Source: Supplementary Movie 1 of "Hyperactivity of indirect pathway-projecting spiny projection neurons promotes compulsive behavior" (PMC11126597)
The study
The authors image calcium activity in striatal neurons of freely moving mice during spontaneous grooming, comparing Sapap3-knockout mice (a model of compulsive grooming) with wild-type littermates.

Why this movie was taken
It is an example of the raw data and the extracted signal when all central striatal neuron types are labelled. Neurons express the calcium sensor GCaMP6m from the human synapsin promoter (brighter when calcium rises) and are viewed through an implanted 500 µm GRIN lens with a head-mounted single-photon microscope during a baseline grooming session. One representative mouse; genotype not stated. Top left: raw fluorescence (grey). Top right: signal extracted from the same recording by CNMFe, software that isolates putative single neurons; colour key not given, presumably blue low, yellow high. The lower half is black in the first and last frames. The printed clock, apparently in seconds, runs from 0.10 to 2400.10 (40 min, played 8x faster). No scale bar. The mouse's behaviour is not shown in these two panels.

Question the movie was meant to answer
Can signals from individual central striatal neurons be picked out of the raw recording, and how does their activity vary over the session?

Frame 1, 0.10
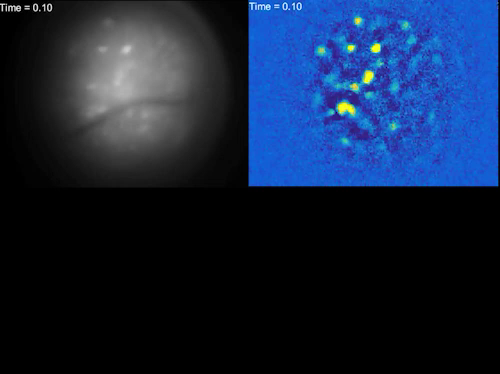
The central striatum is made mostly of GABAergic spiny projection neurons, with a minority of interneurons, and it helps select and sequence actions such as grooming. Spiny neurons are known to rest hyperpolarised and fire only when many cortical and thalamic glutamate inputs converge, so at any moment few should be active. Spikes open voltage-gated calcium channels, and the calcium that enters binds GCaMP6m, which brightens quickly and dims over roughly a second as calcium is cleared. The synapsin promoter labels neurons without separating direct-pathway, indirect-pathway and interneuron types. The recording asks whether single cells can be separated and how their activity varies as the mouse behaves freely.

Activity already looks sparse: two compact somata stand out in the raw view above a diffuse glow, probably neuropil and out-of-focus cells. A blood vessel crosses the tissue as a dark curved band, presumably because haemoglobin absorbs the light. With the background removed, about five strong sources and a dozen or so weaker ones appear, including a bilobed source beside the vessel that is probably two adjoining neurons. One frame cannot tell a calcium transient from a cell with a constantly bright baseline, and grooming cannot be judged here.

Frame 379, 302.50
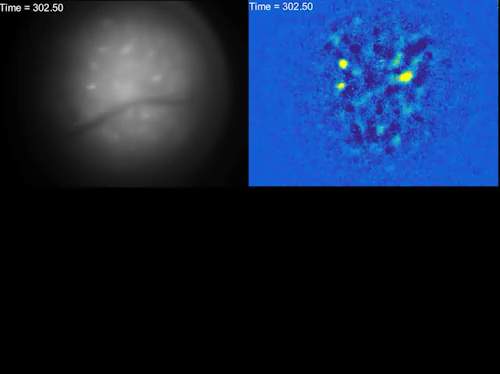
Different striatal neurons take turns being active, and now and then many join at once. About three strong sources remain now, as at 154 s, but around twenty sources were active near 115, 168 and 288 s and only one or two near 221 s. This is brief shared recruitment laid over constant turnover. The lens rim shifted slightly at 115 and 288 s, so movement may add weaker signal there, but the tissue and its vessel have not drifted.

The brighter of the two original somata settles the earlier doubt. Its signal was strong for most of the first 38 s, vanished, returned at the same spot from about 120 to 158 s, and is absent again, although its body still glows dimly in the raw view. Its calcium therefore rose again above a resting GCaMP6m baseline, for tens of seconds at a time. A soma at the left edge, above the vessel, fired in separate bouts (14 to 34, 168 to 178 and 197 to 206 s, and several from 235 s), was silent between them, and is active again now.

Shifting cortical and thalamic input probably recruits different neurons as behaviour changes, but no link to grooming can be drawn here.

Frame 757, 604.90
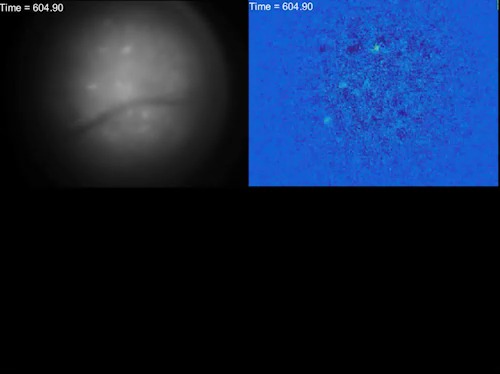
Activity in this patch of striatum rises and falls, and at this sample it has dropped almost to silence. In between, small changing groups alternated with brief surges: about eighteen sources were active at 360 s and about fifteen at 461 and 509 s, on both sides of the vessel, while only one soma stood out at 346 s and none at 566 s. Two or three strong sources were still active at 595 s, so the present lull set in within about 10 s. Only about three faint sources remain now. The tissue is still in view, with the vessel in place and several somata still glowing in the raw image, so lost focus or bleaching is an unlikely cause.

The left-edge soma keeps firing in separate bouts: it was active from 355 to 365 s, silent from 370 to 413 s, then mostly active from 418 to 451 s and again from 475, 504, 538 and 581 s. Its raw glow brightened and dimmed in step, which supports the extraction.

Weaker convergent cortical and thalamic drive, perhaps while the mouse is at rest, could explain the lull. One sample cannot show how long it lasts.

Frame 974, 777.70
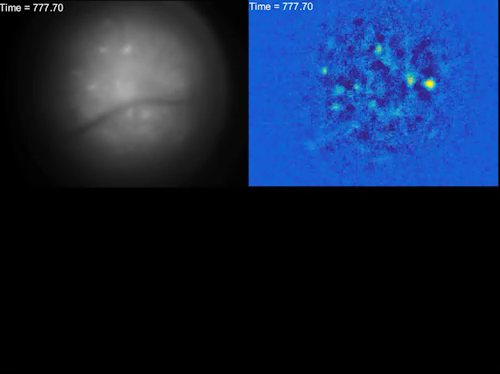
The striatal network came out of its lull within about 5 s and then, at 629 s, produced its broadest coactivity so far, with nearly thirty sources on both sides of the vessel. Five seconds later few of these stood out, so the shared recruitment was brief. A deeper dip followed, with no clear source at 677 to 682 s and one strong soma low in the field at 691 s, before about fourteen sources appeared at 701 and 711 s. Now two neurons above the vessel's right end dominate, with about seven weaker sources. One of them had also joined the 629 s surge and the other had not been strong in this interval, so recruitment is still shifting.

The left-edge soma fired in several bouts, alone at 624 s between two population peaks and brightest in the raw view at 643 s, and is silent now. Probably bursts of spikes let in calcium that was then cleared. Two upper somata were active together near 634 s, but only one has clear signal now, so shared activity is not fixed.

Near 720 s several sources appeared among broad streaks and dark patches, perhaps synchronous neuropil input, though slight brain movement could do the same. Shifting convergent input as behaviour changes remains the likely driver.

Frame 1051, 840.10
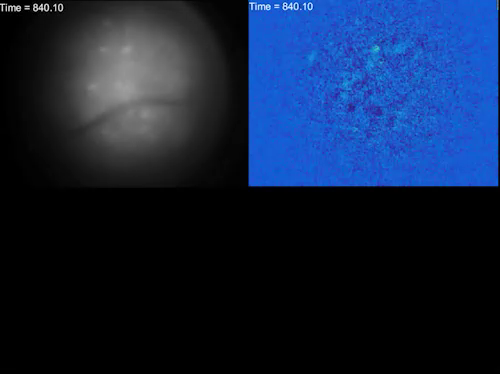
The striatal network has fallen from shared activity to near silence within about 5 s, the last of several such swings in this interval. Around 787 s roughly ten neurons were active together on both sides of the vessel. By 797 s only about three were strong and at 821 s almost none, but about eleven sources were active again at 826 s, several low in the field, and about six at 835 s. Now only a trace remains at one upper soma, so weak that it may be residual baseline glow. Resting somata still glow in the raw view and the vessel is in place, so loss of focus does not explain the lull.

The left-edge soma fired on its own schedule, strong in both views at 797 s after the first burst had faded, weaker by 807 s and strong again at 811 s. The dip means it fired a second time. It was silent during the 787 and 826 s bursts. Below the vessel, two neighbouring somata were active together at 787 s, but only one was at 797 s, which supports their being separate cells.

Convergent excitatory drive probably rose and fell several times; without the behaviour, its link to grooming is unknown.

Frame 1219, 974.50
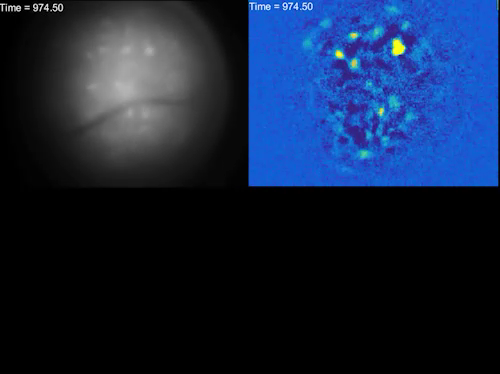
The striatal network rebuilt its activity within 5 s of the lull, then repeatedly thinned out and recovered, each time with a largely different set of neurons. About eleven sources were active at 845 and 850 s, many below the vessel at 850 s. One or two neurons dominated at 864, 879 and 883 s, about a dozen sources were active at 907 and 931 s, few remained at 950 s, and now many have returned on both sides of the vessel.

The left-edge soma fired in short separate bouts: 859 to 869, 883, 893 to 898, 922 to 931, 941 and 960 to 965 s, with its raw glow following, and it is silent now in the population's upswing. A soma below the vessel was active at 864 and 907 s but not between, so cells can rejoin. The strongest source now is bilobed, and a soma has brightened there in the raw view, supporting the extraction. The same source was active at 855, 898 and 941 s, with both lobes rising together, so they cannot be counted as two independent neurons here.

Fluctuating cortical and thalamic drive probably sets these swings, but their behavioural cause remains unseen.

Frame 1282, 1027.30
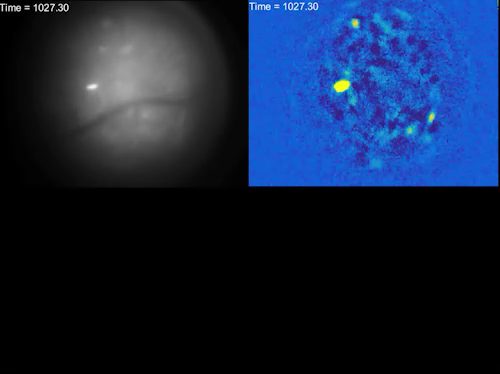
One neuron, the left-edge soma, is firing in an unusually dense series of flares while the rest of the network keeps switching around it. It had no clear extracted signal at 974 s, was strong at 984 and 989 s, fell to its baseline glow in both views at 994 s, and has been active since 999 s with one marked dip at 1013 s. It is now at its brightest of this interval in the raw view. The return to baseline at 994 s shows that it fired in repeated bursts and did not hold one continuous discharge. Such dense bursting may reflect recurring strong input or an interneuron-like firing pattern; the synapsin label cannot tell.

The bilobed source was silent by 984 s, and its raw soma dimmed with it. The left-edge soma was almost alone at 989 and 999 s, a dozen or more other sources joined at 1008 and 1018 s, and at 1013 s between them the field was nearly silent. Now only about three others are clear. This soma's activity is thus partly independent of the local population, arguing against a shared background signal as its source.

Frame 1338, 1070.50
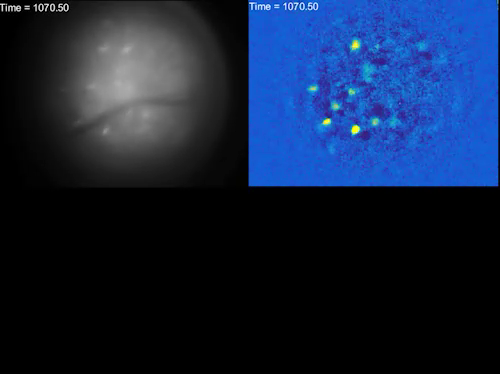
The left-edge soma has ended its dense series of flares while other striatal neurons have been recruited. From 999 s it was active at almost every sample, with the dip at 1013 s, waned at 1046 s, flared again in both views at 1051 s and was still active at 1056 s. By 1061 s its signal had nearly gone, and it has none now, though its body still glows dimly in the raw view. The series therefore spanned about 57 s. It stopped within roughly 5 s of its last flare, so it probably ceased firing fairly abruptly, as input ended or adaptation built up. Silence after such a series argues against constant tonic firing, but does not identify the cell type.

At 1042 s this soma was almost alone, so its firing again outlasted a network lull. After a quiet sample at 1066 s about nine sources are active, mostly around the vessel's left part; two there have also brightened in the raw view, supporting the extraction. Shared input could explain this grouping, but one sample cannot separate that from chance, and imaging studies disagree on whether nearby spiny neurons form compact coactive clusters (PMC11057506).

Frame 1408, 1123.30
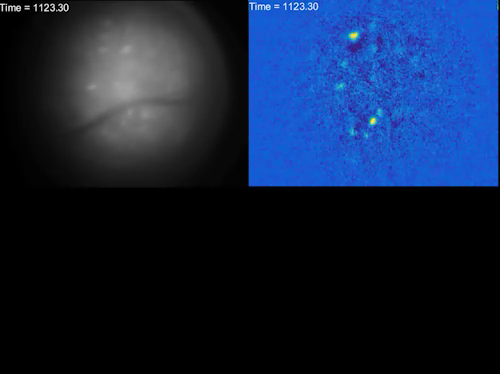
The striatal network went through several brief shared events and quiet spells. About a dozen sources were active at 1080 s and about fifteen at 1090 s, spread above and beside the vessel, yet only one stood out at 1099 s. Another nine appeared at 1118 s, scattered on both sides of the vessel. Now two are clear, one near the top and one below the vessel.

The left-edge soma switched from its dense series to shorter flares. It was strong at 1090 s, silent at 1094 and 1099 s, strong at 1104 s, weaker at 1109 s, and reached this interval's peak at 1114 s before fading by now, with its raw glow following. The flares at 1104 and 1114 s came while few others were active, so this neuron probably received its own bursts of excitatory input, and its firing is not locked to the population's.

The group near the vessel's left part does not look like a fixed ensemble. One member was active at 1070 s, absent at 1080 s and back at 1090 s, but with different strong neighbours. Shifting cortical and thalamic input could explain this; the behaviour remains unseen.

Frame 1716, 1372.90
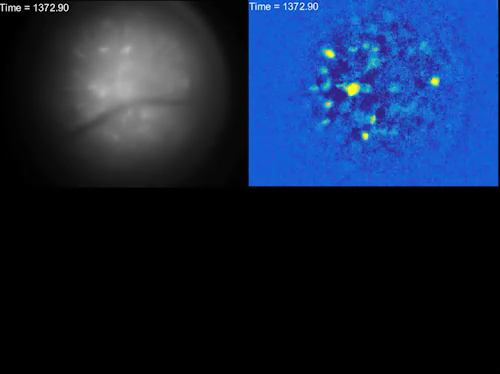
The striatal network built from near silence at 1234 s to its strongest coactivity of this interval at 1248 s, when about sixteen sources were active. One soma low in the field had dominated at 1166 s; a close neighbour was active at 1210 and 1248 s, its body brighter in the raw view both times. Several of the 1248 s cells lay in a diagonal band above the vessel, which may share excitatory input; the tissue and lens rim barely moved, so movement is an unlikely cause.

A second surge of about twelve sources at 1282 s collapsed to none by 1291 s, while resting somata still glowed, so coincident cortical and thalamic drive probably fell. About nine returned at 1296 s, and few were active at 1330 s. About five strong ones have now appeared, largely different from those at 1248 s; three brighten in the raw view too.

The left-edge soma fired in many short bouts, including 1176 to 1181, 1214 to 1219, 1238 to 1243, 1258, 1267, 1301 and 1344 s. Its signal preceded the 1248 s surge and fell during it, so it was again out of step with the population. Its immediate neighbour is now the strongest source, and a thin extension reaches toward it, either a process or overlapping signal, so these two are not cleanly separated here.

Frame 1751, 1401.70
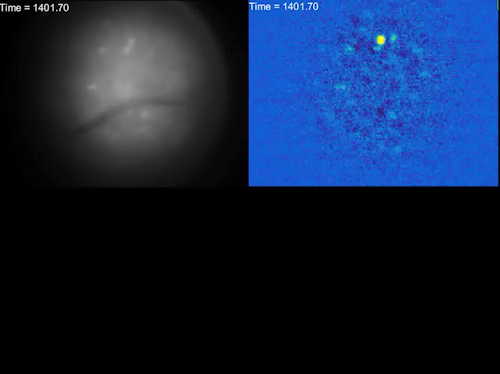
The left-edge soma has fired one of its strongest sampled flares while the network around it fell quiet. The set active at 1373 s had faded by 1378 s. This soma then went from weak to intense in both views within 5 s, and stood alone at 1387 s. Its signal shrank by 1392 s and is faint now. The fast rise fits a burst of spikes opening calcium channels; the decline over roughly 10 s is slow for GCaMP6m after one burst, so firing probably tapered.

At 1397 s the left-edge soma, the neighbour that dominated at 1373 s and a third source just below showed separate peaks, easing my doubt about separating the first two. Broad streaks and an arc at the lens rim suggest movement contributed to that sample, so I would not read it as a network surge.

One neuron near the top now dominates. Its body has brightened just above the brighter original soma in the raw view, so it is probably a distinct, newly recruited cell.

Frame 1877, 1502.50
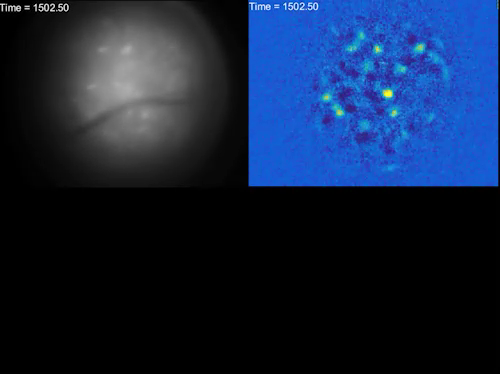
The striatal network alternated between one to a few active neurons and brief broader coactivity, and is broadly active again now. No source stood out at 1406 or 1426 s and one to three did at most samples, but about eleven were active at 1459 s, followed by a lull at 1469 s. About ten are active now on both sides of the vessel. The left-edge soma fired in several bouts: strong and alone at 1416 s, silent at 1435 s, active from 1445 to 1450 s, silent during the 1459 s event, alone again at 1474 s and intense in both views at 1483 s. It is silent now, so even a broad rise in convergent input does not reliably recruit it. The overall raw glow has also risen and an arc marks the lens rim, so neuropil or slight movement may add to the present activity.

At 1483 s thin branches fanned upward from a bright spot low in the field, possibly calcium-filled dendrites, though shifting vessel edges could look similar.

The brighter original soma is active again in both views, just below the neuron that dominated at 1402 s, which supports their being separate cells.

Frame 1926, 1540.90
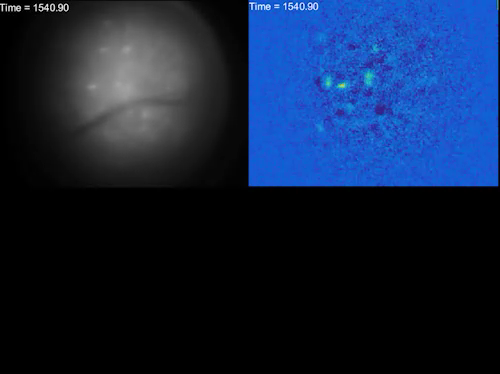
The striatal network surged once more, with yet another set of neurons, and then fell back toward quiet. At 1521 s about six neurons were intensely active on both sides of the vessel, and at least three bodies brightened in the raw view. By 1526 s that set had faded, consistent with a short burst of convergent input followed by calcium clearance.

The two original upper somata behaved differently: the dimmer was active alone at 1507 s, both were active at 1512 and 1526 s, and both were weak during the surge. They may share input that the surge set lacked, although background subtraction, which leaves dark patches beside strong sources, could have understated them.

The left-edge soma again missed the surge, while a source just above and beside it was strong. It flared in both views at 1536 s and is weaker now, with only two other clear sources. This repeats its partial independence from the population; the behavioural trigger is unseen.

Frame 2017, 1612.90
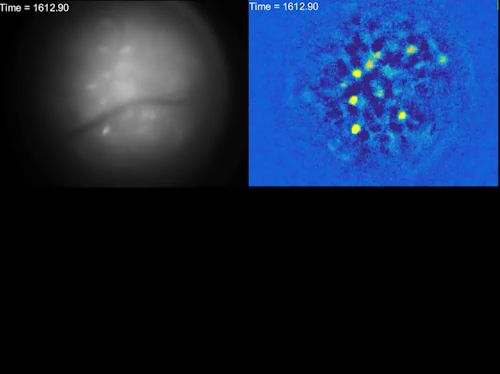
The striatal network sank to silence and then surged within about 5 s. An earlier surge of about twelve sources at 1546 s had faded to five modest ones at 1550 s and few by 1565 s. One upper neuron then dominated at 1574 s, lost its signal at 1584 s and dominated again at 1589 s, its body brighter in the raw view, so it fired twice. The left-edge soma was active from 1594 to 1598 s with only a weak remnant at 1603 s, and nothing stood out at 1608 s. Now about ten neurons are active on both sides of the vessel, four intensely, and at least three bodies have brightened in the raw view, probably as convergent excitatory input rose together. The tissue and lens rim barely moved, so movement is unlikely to explain the surge.

The dominant upper neuron has dropped out of the surge while its immediate neighbour has joined, and the left-edge soma stays weak, so recruitment remains selective.

In the lull, dark patches lay on the two original somata, probably because these cells had fallen below the software's estimated background. Dark patches therefore do not only flank strong sources.

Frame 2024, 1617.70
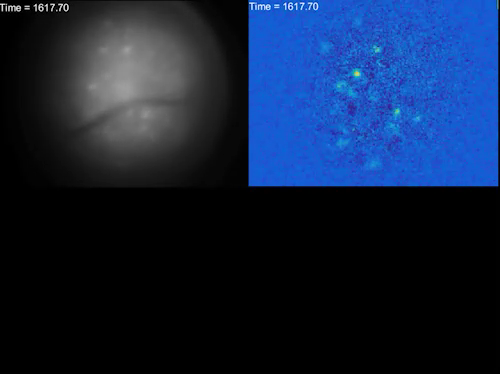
The striatal surge has collapsed within about 5 s, leaving one neuron moderately active and a few weak sources. The intense soma below the vessel's left part has lost its signal and its raw glow, so its calcium really fell. GCaMP6m reports clearance over roughly a second after a brief burst, so firing in most of these neurons probably stopped soon after the surge as convergent excitatory drive ebbed.

Decay was not uniform. One of the four strongest neurons, above the vessel, still shows signal at the same spot, either because it fired longer or because its larger calcium load is still clearing. The strong source below the vessel has given way to a weaker peak just beside it, probably a neighbouring cell, because the persistent neuron has not shifted.

The left-edge soma stays weak in both states. Most dark patches vanished with the surge, so many were probably background over-subtraction during raised shared glow, not neurons falling silent.

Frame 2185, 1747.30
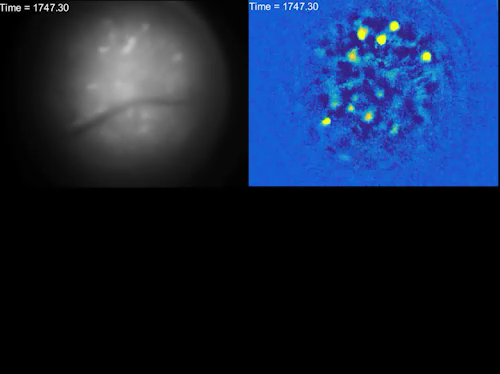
The striatal network has gone from brief events separated by silence to about 25 s of sustained, high activity. Earlier in the interval about seventeen sources were active at 1632 and 1666 s, each event short, and nothing stood out at 1642 or 1699 s. The left-edge soma fired in bouts, almost alone at 1646 and 1685 s.

Activity jumped from a few sources at 1718 s to about eighteen at 1723 s and has stayed at thirteen to twenty at every sample since. Its membership keeps changing, so many neurons share raised activity without forming one fixed set. The left-edge soma was intense in both views at 1723 and 1728 s, alongside both original somata at 1728 s, so its earlier absences from surges were not a fixed exclusion and the original somata do not lack input in every surge. The original somata have stayed active through most of this period.

Now the left-edge soma has no clear signal, while three neurons near the top are intense, with bright bodies in the raw view. One soma far to the right was active at 1723 to 1728 s, silent at 1733 to 1742 s and is strong again, so it fired repeatedly. Convergent excitation, or the general excitability of the network, has probably risen for many cells. Raised shared glow and slight rim shifts suggest neuropil or movement adds the weaker streaks.

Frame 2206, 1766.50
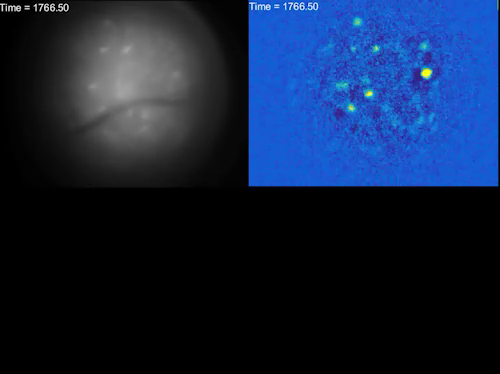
The sustained high activity eased over about 15 s, as one set of neurons gave way to another and then to fewer cells. The three intense upper neurons had mostly lost their signal by 1752 s, but about sixteen sources were still active then, in a different combination near the vessel's left part and at the original somata. The count fell to twelve at 1757 s and about eight now, and shared raw glow fell too, as expected when convergent excitation ebbs and calcium is cleared.

The two original somata outlasted the upper group: both were strong at 1752 and 1757 s, the dimmer one weakened by 1762 s, and both are faint now. They had already been active at several samples since 1728 s. A soma beside the vessel's left part, active since about 1733 s, strengthened at 1752 s and is fading. Thirty seconds or so of signal means continued or repeated firing, perhaps from persistent input, and staggered endings suggest separate control.

Now a different far-right neuron, below the one active at 1728 and 1747 s, is intense after showing no signal 5 s ago, and its body has brightened in the raw view.

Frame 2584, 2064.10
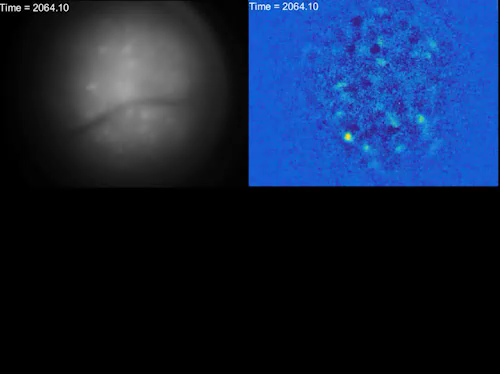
The raised activity returned and lasted until about 1870 s, after which the striatal network quietened. About twenty-five sources were active at 1786 s, fifteen at 1790 s, twenty at 1838 s and twenty-one at 1862 s, when thirteen were clearly active in an upper-right band and a left cluster and several bodies brightened in the raw view. The rim barely moved at 1862 s, so movement is unlikely to account for it. The two original somata had clear signal at many samples during this period. A slow rise in excitatory drive or in neuromodulator-controlled excitability could underlie such a state, but neither is seen. Such strong responses half an hour in argue against bleaching or sensor failure.

From 1877 s most samples held a few neurons, and almost none were active at 1925 to 1930 s. A mostly left-sided group, including both original somata, was active at 1968 s and another set at 2016 s.

The left-edge soma followed its own schedule. It was intense in the 1790 s surge, active at 1834 and 1843 to 1848 s, lacked signal at 1862 s while a source just above it was strong, and fired again at 1872, 1891, 1934, 1963 to 1978 and 2002 to 2016 s.

Now one neuron low in the field, below the vessel, stands out above weak sources, and the original somata have dimmed in the raw view, probably as convergent excitation ebbed.

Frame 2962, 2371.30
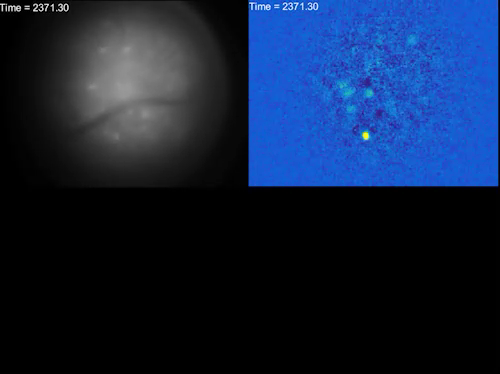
Activity in this striatal patch is quieter overall but still broken by brief surges. About nine sources were active at 2122 s, ten to thirteen at 2165 to 2170 s, fifteen at 2208 s, fifteen at 2251 s and sixteen at 2362 s, while only one or two stood out at 2117 s and from 2218 to 2232 s. Each surge thinned within about 5 to 10 s, presumably as convergent excitation fell and calcium was cleared, and now one neuron stands out.

The left-edge soma had two of its long active spells, strong at every sample from 2165 to 2194 s and at nearly every sample from 2333 to 2362 s, and shorter ones near 2246 and 2285 s. It was the brightest cell in both views at 2170 s and was nearly alone at 2338 to 2347 s, so it can join a surge or fire without one.

Below the vessel, one neuron was intense at 2266 s and a close neighbour is intense now, each with a brighter body in the raw view. The left-edge soma has not moved, so these are two cells and not drift. Neither is the low neuron active at 2064 s. Turnover therefore persists among near neighbours, and strong responses this late again argue against bleaching. Nothing here ties these events to grooming.

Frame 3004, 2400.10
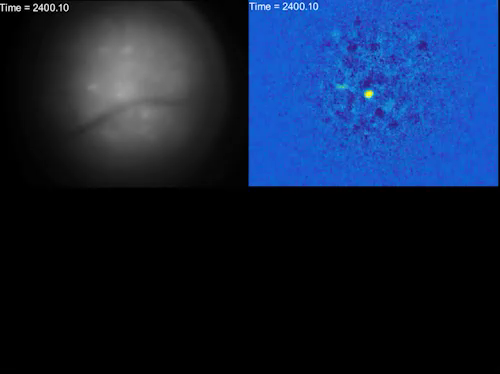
The striatal network ends the session with one more broad surge, a collapse and a weaker recovery. At 2376 s about fifteen sources were active on both sides of the vessel, many intensely, and several bodies brightened in the raw view; by 2381 s one neuron near the top dominated, and by 2386 s none stood out. Most firing had therefore stopped within seconds, probably as convergent excitation ebbed and calcium was cleared. The low neuron active at 2371 s gave way to two close neighbours in the surge, adding to the turnover.

The left-edge soma had little signal in the surge, though over-subtraction could hide it. It was moderate at 2391 s among about six mostly left-sided cells, and is weak now.

A soma just above the vessel now dominates, its body brighter in the raw view and its signal absent 5 s ago. So individual neurons remain separable after 40 min, and strong shared events still occur. Lulls have become more common than in the opening minutes, so average activity did fall. Whether grooming drives any of this is unseen.

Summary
Striatal spiny projection neurons, which probably make up most of the labelled cells, are known to rest hyperpolarised and to fire when a few strong cortical and thalamic inputs drive them (PMC11057506). Spikes admit calcium, and GCaMP6m brightens and then dims as it is cleared. In this patch, small and changing sets of neurons were active, with lulls (605, 677, 840, 1291, 1608 s) alternating with surges of fifteen or more sources (115, 288, 360, 629, 1248, 2376 s). Most surges were over within 5 to 10 s. Apart from the left-edge soma and a few slowly varying cells, a neuron strong at one sample was rarely strong 4.8 s later. One longer period, from about 1723 to 1870 s, held repeated surges with several times the coactivity before or after it. The left-edge soma behaved differently: it fired in over sixty bouts, mostly 10 to 20 s long and about 30 s apart, and was strong in a third of all samples. Coactivity was highest in the first minutes and lower late, with more lulls, while background glow fell only about 5%. Shifting excitatory input probably drove the turnover, but inputs and behaviour were not seen.

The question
Putative single neurons can be picked out. Compact sources recur at fixed positions while the tissue stays still to a fraction of a cell diameter, and a typical source's extracted signal follows its raw brightness. The clearest cases are the lone upper neuron at 1402 s, the left-edge soma at 1387 s and the soma above the vessel at 2400 s. Separation is weaker for bilobed sources (0.10, 974 s), close neighbours (1373 s) and moments with slight movement or shared glow (115, 288, 1397 s). Activity varies as brief, selective events over a fluctuating level, with one sustained active period and a modest fall from the start to the end. Sampling every 4.8 s limits event rates, and cell type and grooming relation remain unknown.

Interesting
First, the left-edge soma was strong in about 33% of samples, against 8% or less for any other source. Its densest series, 999 to 1056 s, contained a clear dip and followed a return to baseline at 994 s, so it is a train of bursts. Its activity was unrelated to the number of other active cells: it was strong in 31% of the busiest samples and 33% overall, so its absences at 1522, 1862 and 2376 s need no special exclusion. In the paper's D1-Cre, A2a-Cre and GPe-projecting movies the most active source was strong in only about 3, 5 and 11% of samples. An interneuron is possible, but each is one mouse with a dimmer recording. I am confident of the firing pattern and not of the identity; recording with interneuron-specific sensors would test it.

Second, neurons surge together far more than chance allows (the number coactive varied about 2.5 times more than when each cell's timing was shuffled), also in samples with little movement, yet successive surges shared only about 9% of members, much as random pairs of surges did. Correlation between cells did not grow at short distance. This fits work in which distinct subsets of striatal neurons are recruited moment by moment without compact clusters (PMC11057506). Shared drive, a general rise in excitability or residual neuropil could give the synchrony. Confidence is moderate; full-rate traces with imaging of cortical and thalamic axons would test it.

Third, during 1723 to 1870 s the two original somata and one beside the vessel had signal in 55 to 65% of samples, against 4 to 15% otherwise, with brighter bodies in the raw view. This could be a behavioural or neuromodulatory state. I am confident of the period and not of its cause; aligning it with grooming, locomotion and dopamine or acetylcholine sensors would test this.

